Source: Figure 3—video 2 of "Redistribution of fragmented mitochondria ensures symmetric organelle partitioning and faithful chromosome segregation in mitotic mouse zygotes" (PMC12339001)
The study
The authors ask how organelles are positioned and shared out when the fertilised mouse egg divides. They use Trim-Away (Trim21 mRNA plus an antibody injected into the zygote) to degrade Drp1, a key regulator of mitochondrial fission; controls receive Trim21 mRNA plus control IgG.

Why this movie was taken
It films two organelles together in living one-cell embryos through the first cleavage division. Left half: control zygote. Right half, labelled Trim-Away: Drp1-depleted zygote. In each half the left column is mitochondria (mt-GFP, green) and the right column is endoplasmic reticulum (ER-mCherry, red). The lower row repeats the same images in a colour look-up table of signal intensity (blue appears to be low, red high). White arrowheads are added by the authors in some frames. Each image is a Z-projection of eight spinning-disk confocal sections, 5 µm apart, with 15 min between time points. The clock (hours_minutes, relative to nuclear envelope breakdown) runs from 00_00 to 02_15. No scale bar is shown.

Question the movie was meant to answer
How are mitochondria and ER distributed before, during and after the first division, and does this differ between control and Drp1-depleted zygotes?

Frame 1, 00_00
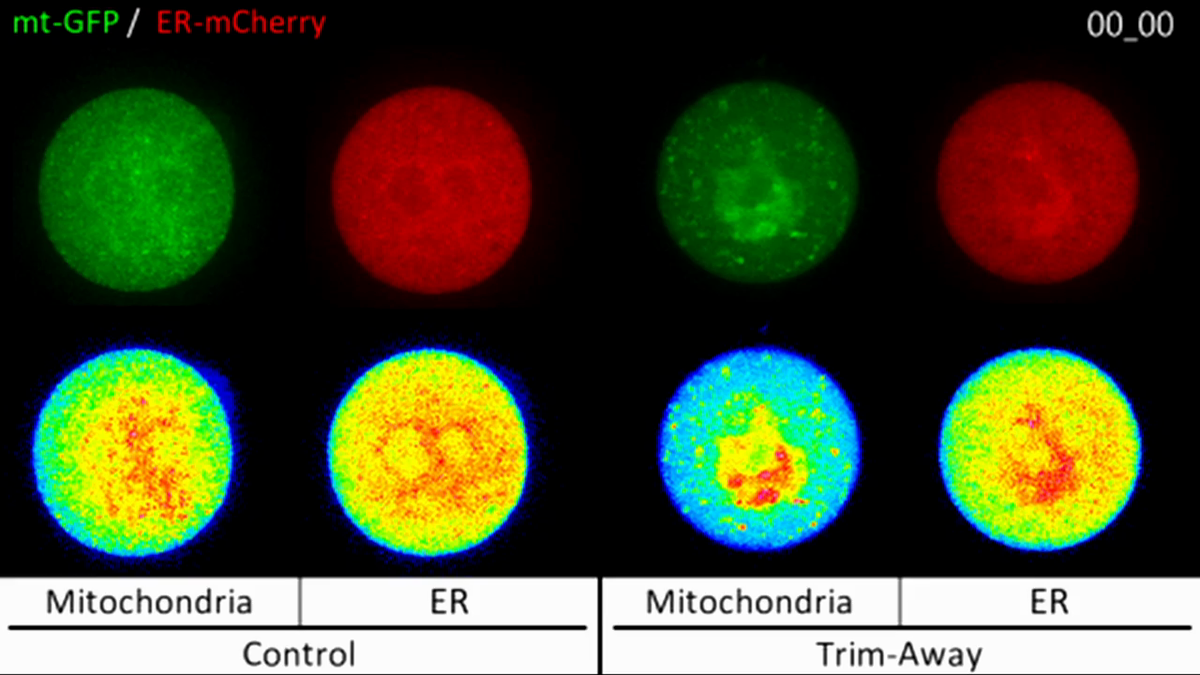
Both zygotes are entering their first mitosis, but their organelles are already arranged differently. A mouse zygote makes no new mitochondria of consequence at this stage, as known from other work, so each daughter cell depends on the maternal stock it receives. Drp1 normally assembles on the outer mitochondrial membrane and constricts it, keeping mitochondria small and dispersible. ER tubules contact mitochondria and often mark fission sites. Degrading Drp1 therefore tests whether fission is needed to spread mitochondria, and perhaps the ER tethered to them, before the cytoplasm is split.

In the control, mt-GFP is finely grained throughout the cytoplasm and moderately richer toward the centre, as expected of small, separate mitochondria. ER-mCherry fills the cell and is slightly enriched around two round, dimmer areas, the pronuclei, which lie side by side; their outlines persist at clock zero, so the envelopes have probably only just begun to open.

In the Drp1-depleted zygote, mitochondria have gathered into a lopsided mass around the nuclear region, with scattered clumps in an otherwise mitochondria-poor periphery. Probably, unopposed fusion or adhesion produced these aggregates. The ER remains widespread, but its brightest patch overlaps the densest mitochondria, suggesting that clustering draws some ER with it. Thus the imbalance precedes division.

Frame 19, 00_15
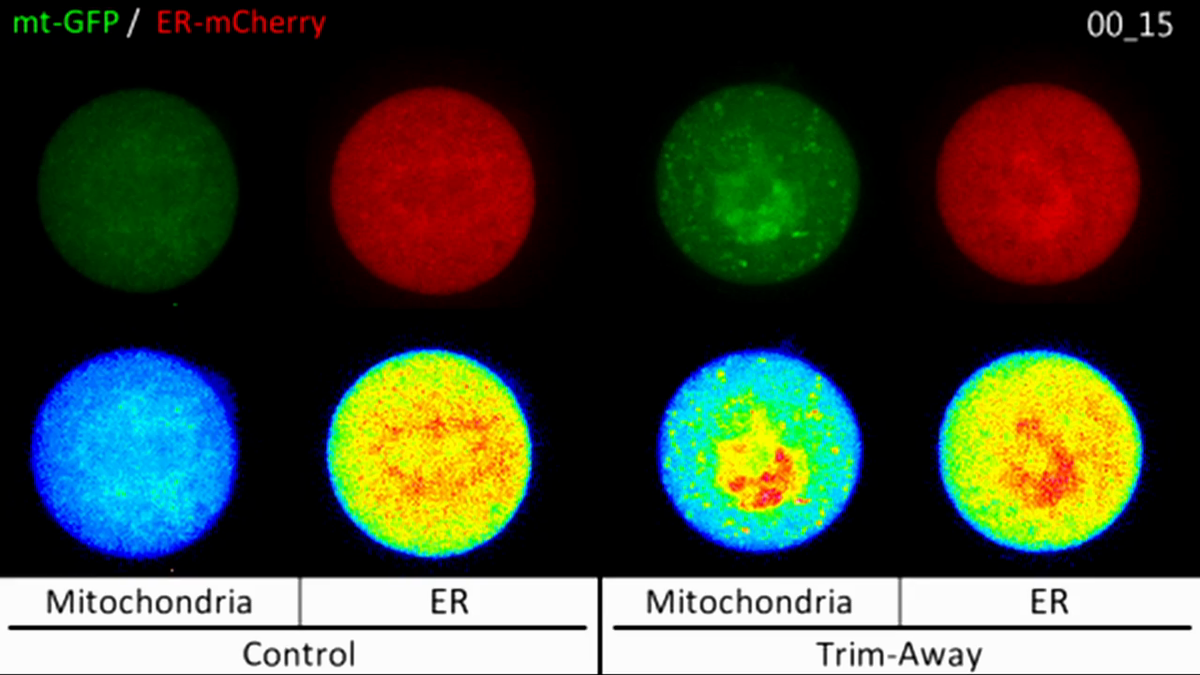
The control zygote is opening its pronuclear envelopes and is probably beginning to assemble its spindle. In the ER channel the two separate round outlines have joined into one elongated zone, bordered on its long sides by richer ER. Two dim pockets remain inside it, split by a fainter ER bridge than at 00_00, so the two pronuclear territories touch but have not yet merged. As known from other mitotic cells, the opened envelope's membranes merge into the ER, while the spindle region largely excludes it. Mouse zygotes first build a separate spindle around each parental genome (PMC8563290), which would fit two pockets, though neither microtubules nor chromosomes are labelled here.

Control mitochondria remain finely dispersed, with a slight central bias. Their mt-GFP signal halves throughout the cell at once, too evenly and abruptly for mitochondrial loss; this is probably a change in illumination or detection, so only their pattern can be compared.

The Drp1-depleted zygote barely rearranges: its mitochondrial mass keeps its shape and heavy side, and peripheral clumps persist. Its ER still forms a crescent over that heavy side, leaving the central zone unevenly enclosed. Entry into mitosis has therefore not, so far, dispersed the aggregates, consistent with physically linked mitochondria.

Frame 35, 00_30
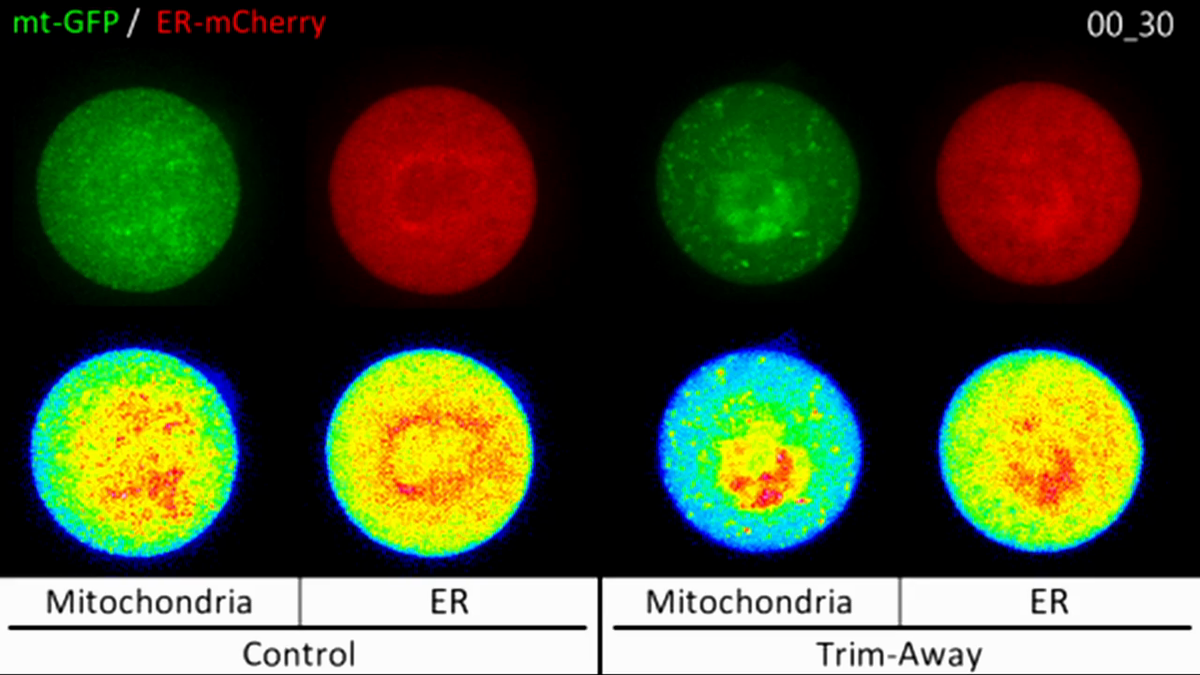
The control zygote has merged its two pronuclear territories into one zone and is drawing its ER around it, where its spindle is probably assembling. The faint ER bridge between the two dim pockets has gone, and the ER-mCherry border, patchy at 00_15, now curves around one end as well as along the long sides, though it is weak along part of one flank. Mitochondria remain fine-grained and are richest in two loose bands roughly along those same flanks. The ER is visibly thinned inside the zone, presumably by spindle microtubules, but mt-GFP there is nearly as strong as in the bands, so this projection does not show mitochondria being excluded. Motors or ER–mitochondria contacts may hold them near the spindle region, placing stock on both sides of it. The mt-GFP signal has rebounded throughout the cell, which supports the view that its earlier drop was a detection artefact, since mitochondria could not be lost and remade in 15 min.

The Drp1-depleted zygote builds no comparable border. Its mitochondrial mass is almost unchanged, and its ER crescent has shrunk to a compact patch over the densest mitochondria, with a small detached spot where its far end was. This fits clustered mitochondria retaining ER on one side, though overlap alone does not prove tethering.

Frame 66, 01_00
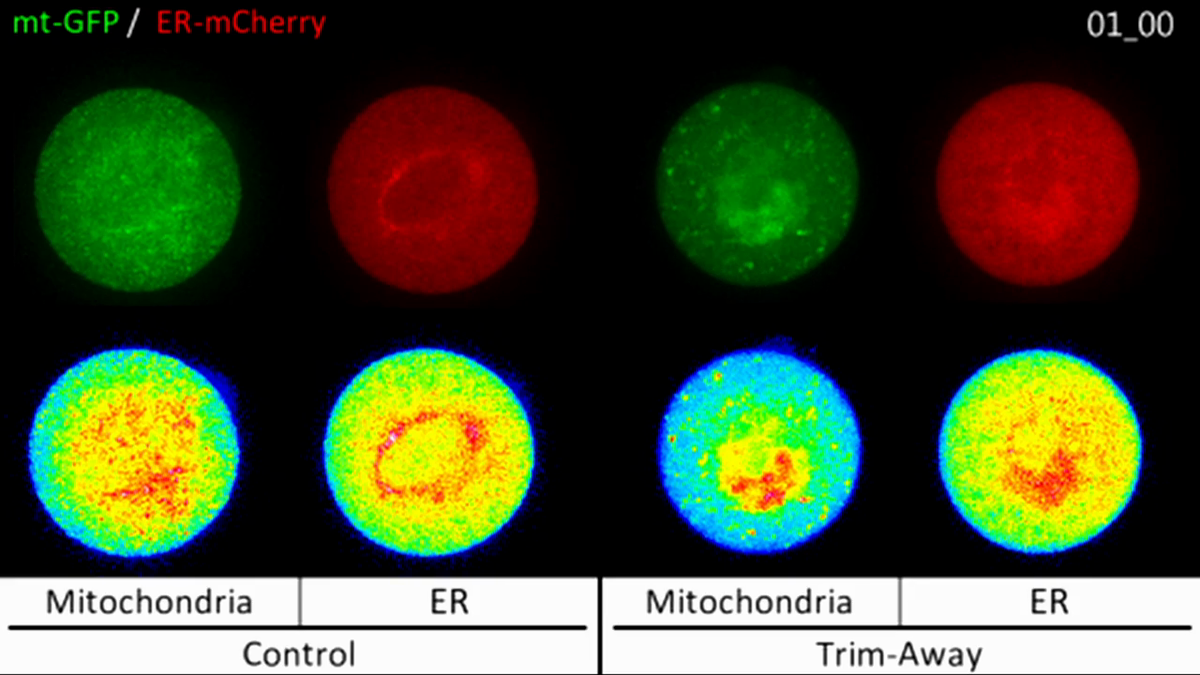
The control zygote has gathered its ER into a sharp but incomplete oval shell, probably around a maturing bipolar spindle. Both ends and one flank are strongly outlined, while the opposite flank stays faint. Its long axis has tilted by roughly 20° since 00_30, which suggests that the spindle is turning or that its two halves are aligning; in mouse zygotes the two parental spindles are known to align their axes before anaphase (PMC8563290). ER-mCherry was strongest by 00_45 along an arc from one end onto the adjoining flank, then also formed a compact patch at the opposite end. If these ends are the spindle poles, ER is collecting there along microtubules. The carrier is unclear: frog egg extracts implicated dynein, but in dividing Drosophila cells ER reaches the poles without it (PMC6932760, PMC6713755). Mitochondria stay fine-grained, with a few thin streaks along one flank. They are about 40–50% richer in and around the oval than near the cortex but show no sharp rim, so they follow the spindle boundary much more loosely than the ER does.

The Drp1-depleted zygote now shows a faint, incomplete ER border around its central zone, already hinted at by 00_45. Most of the enriched ER, however, has broadened into a wedge over the nearly motionless mitochondrial mass. Spindle-associated ER recruitment may therefore still operate, but in competition with, or obstructed by, the aggregate.

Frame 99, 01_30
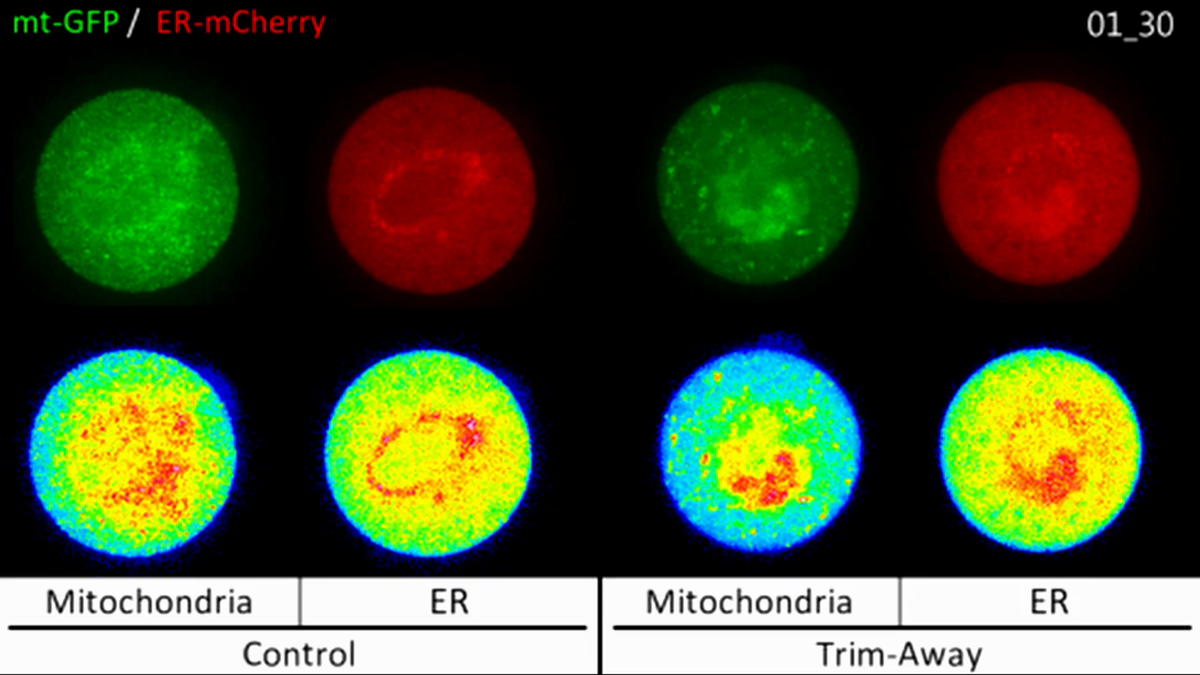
The control zygote holds its mitotic arrangement, probably in metaphase. Its ER-mCherry oval keeps its tilt and shows no clear lengthening or cleavage furrow, so there is no sign of anaphase. The ER patch at one end has become denser, mostly by 01_15, while the flank that was already faint at 01_00 remains open, so the shell is still incomplete rather than newly broken. Continued microtubule-dependent gathering of ER at a pole could explain the patch, but with tubulin unlabelled, a tilted spindle projected unevenly is also possible, and would account for the open flank as well. Mitochondria stay fine-grained; their thin streaks give way to looser, richer areas on both flanks near the dense end.

The Drp1-depleted zygote now gathers a small second ER patch across the central zone from its aggregate, faint at 01_15 and clearer by 01_30. This strengthens the idea that spindle-linked ER recruitment survives. Most enriched ER nevertheless stays over the nearly motionless mitochondrial mass, leaving both organelles lopsided as division approaches.

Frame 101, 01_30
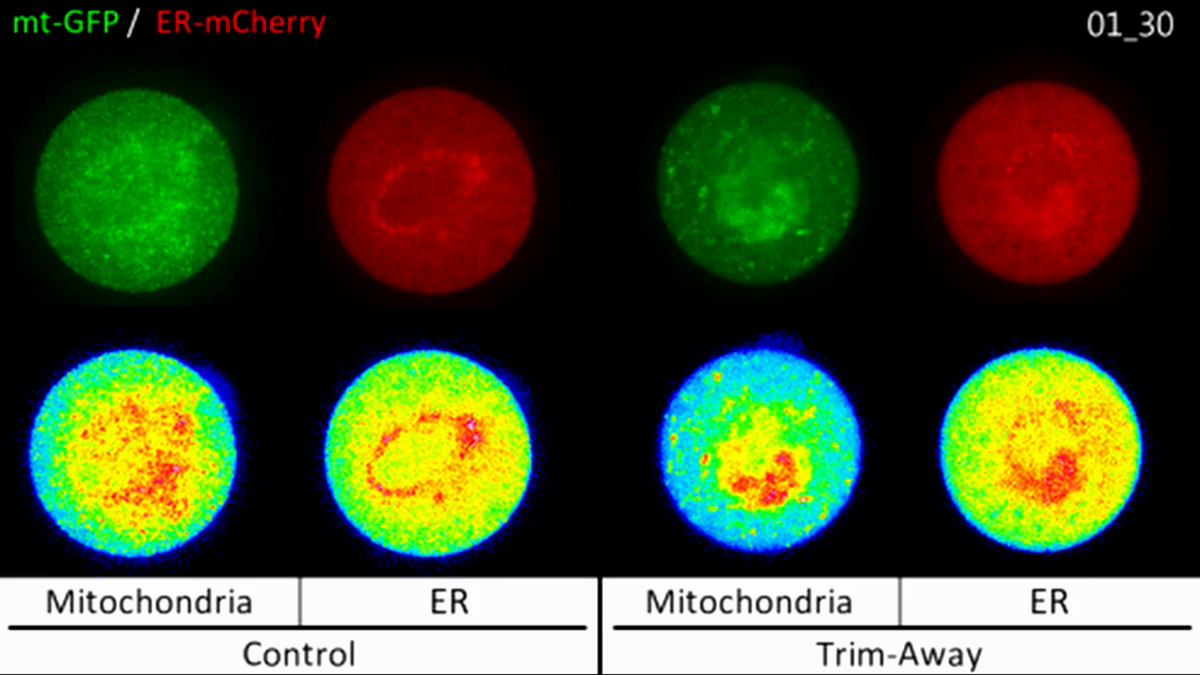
Neither zygote has advanced: the clock still reads 01_30 and both organelles keep the same pattern, so this is the same time point held on screen. The stillness is therefore not evidence of a metaphase pause or of immobile mitochondria.

The state before division stands as described. The control keeps its ER in an oval border, densest at one end, among finely dispersed mitochondria. The Drp1-depleted zygote keeps its densest mitochondria and most of its enriched ER together on one side of the central zone, with only a small ER patch opposite. Neither cell shows a furrow. What remains open is whether the cleavage plane will cut through the aggregate or leave most of it to one daughter.

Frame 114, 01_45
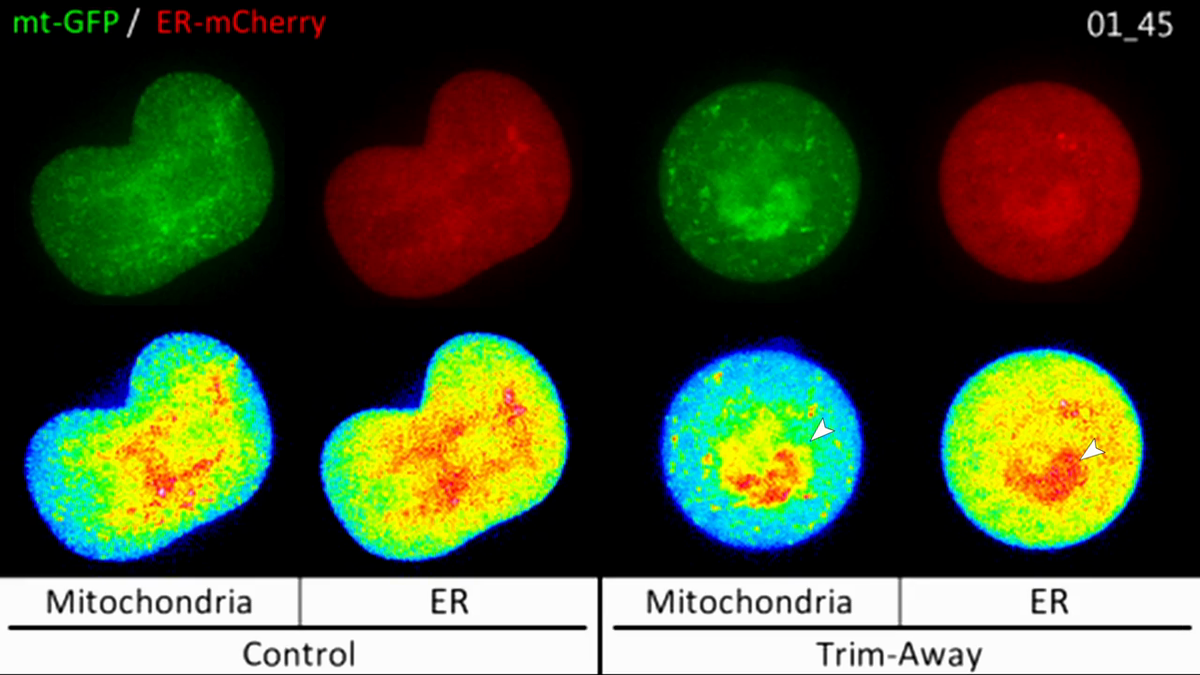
The control zygote has entered cytokinesis, so anaphase probably began within these 15 minutes. The cell elongates along the long axis of its former ER oval, and a furrow cuts across that axis, supporting the view that the oval enclosed the spindle with its ends near the poles. One side ingresses deeply while the opposite side barely indents, so the presumed actomyosin ring is closing unevenly.

The ER loses its sharp border, consistent with spindle remodelling. ER-mCherry is now rich across the cell's middle and around a dim pocket in one lobe, with a fainter pocket in the other; these may be separating spindle or chromosome regions. The compact patch at one presumed pole persists. Mitochondria largely follow the same pattern: they are densest across the middle and in streaks flanking the clearer pocket, and sparse toward the outer cortex of both lobes. The control stock is therefore gathered beside the spindle region rather than spread evenly, and because it straddles the furrow, each future daughter receives some.

The Drp1-depleted zygote remains round and unfurrowed, though one embryo cannot establish a delay. Its aggregate stays put, with enriched ER over it where the arrowheads point, and the opposite ER patch becomes more compact, perhaps at a pole.

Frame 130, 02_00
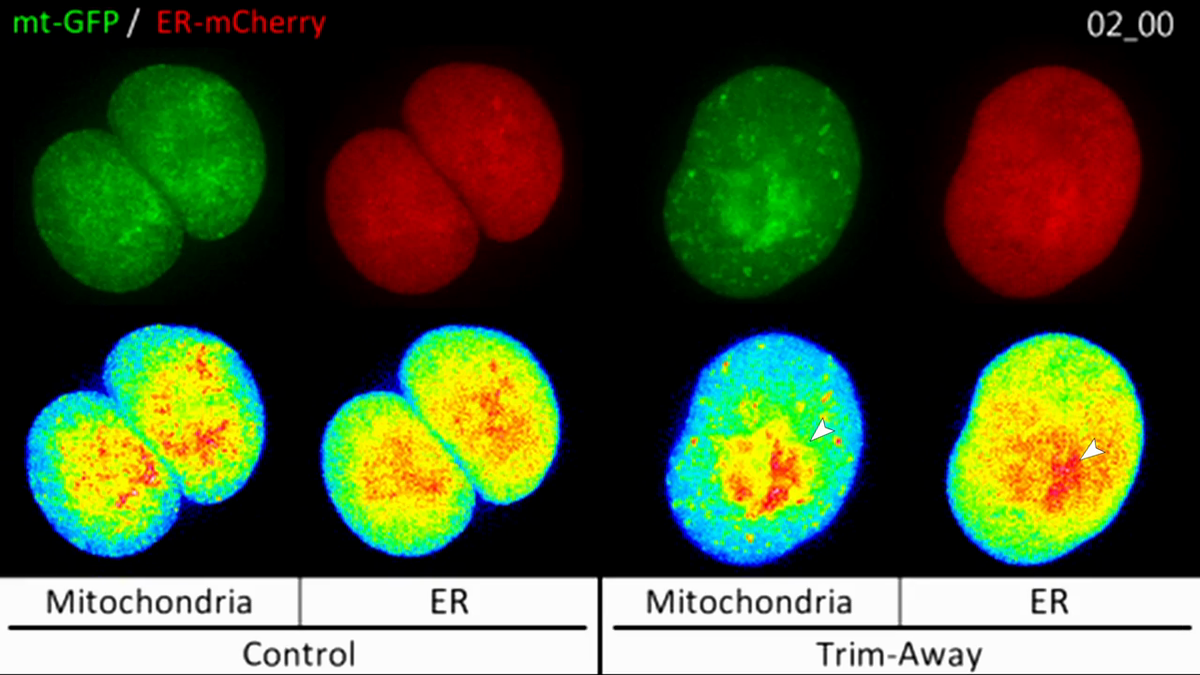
The control zygote has apparently completed furrow ingression, forming two daughters of similar size (about 55:45 in projected area) pressed together along a dim boundary, though a thin midbody bridge could persist unseen. Both inherit fine-grained mitochondria and ER, with mt-GFP and ER-mCherry divided in nearly the same proportion as their area. Small, separate mitochondria can probably be shared out because they lay in loose bands along the spindle region that the furrow then crossed. The compact ER patch at the presumed pole has largely dispersed, as expected when spindle-dependent organisation relaxes on mitotic exit.

The Drp1-depleted zygote now begins cytokinesis: it elongates and indents shallowly on one side, with little or no indentation opposite. Cleavage machinery therefore engages despite the aggregate, about one time point after the control. The cell lengthens along a line close to the one from its centre to the earlier second ER patch, which supports that patch having marked a pole. The aggregate is reshaped into two unequal, dense lobes separated by a paler cleft, perhaps under spindle or cortical forces, but it remains cohesive. The cleft runs along the division axis, not across it, so it does not split the mass between the daughters: about nine-tenths of the brightest mitochondrial signal lies in one prospective half. The overlying ER narrows into a matching streak in that half, and the opposite patch fades. Uneven inheritance looks likely but is not yet settled.

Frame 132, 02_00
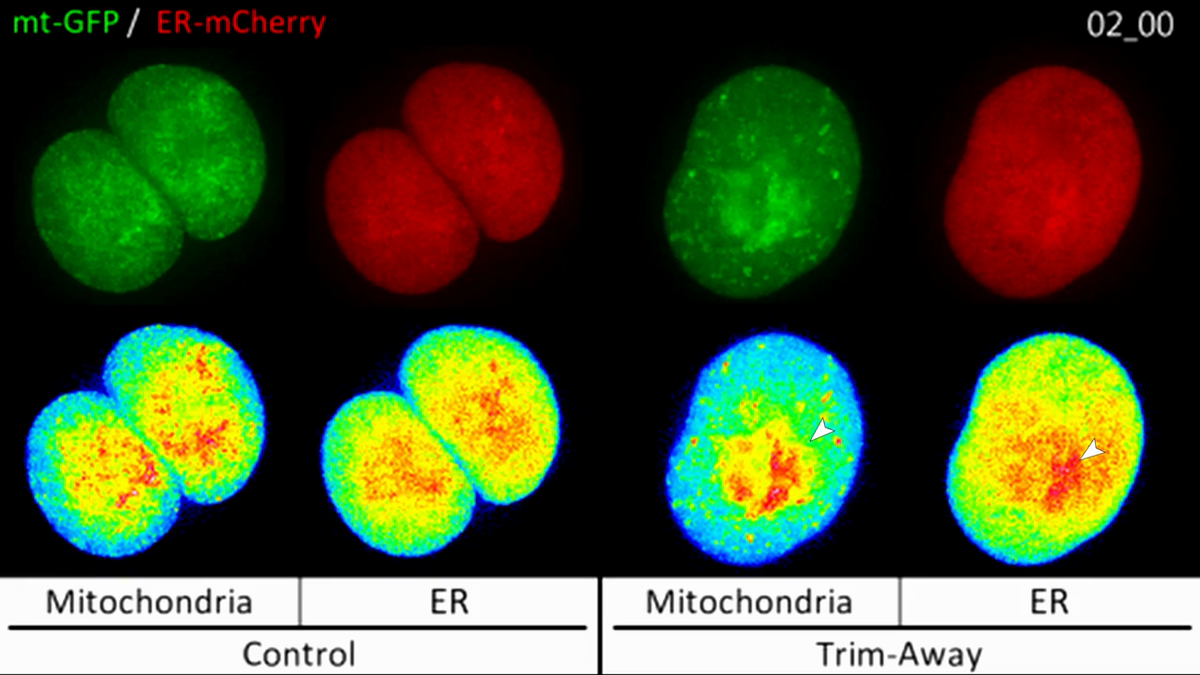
Neither zygote has advanced: the clock still reads 02_00 and both organelles keep exactly the same pattern, so this is one time point held on screen. The stillness therefore does not show a stalled furrow or a static aggregate in the Drp1-depleted zygote.

The control has already partitioned its fine-grained mitochondria and its ER between two daughters, whereas the Drp1-depleted zygote has only started to indent. The indentation lies where the cell's midplane, taken across its long axis, meets the surface, so that plane is the best guess for the cut. It would pass the edge of the aggregate, leaving most of the mass and the ER streak over it, near which the arrowheads point, in one daughter. The furrow could still shave off part of the mass or push it aside, and a projection cannot show its depth relative to the plane.

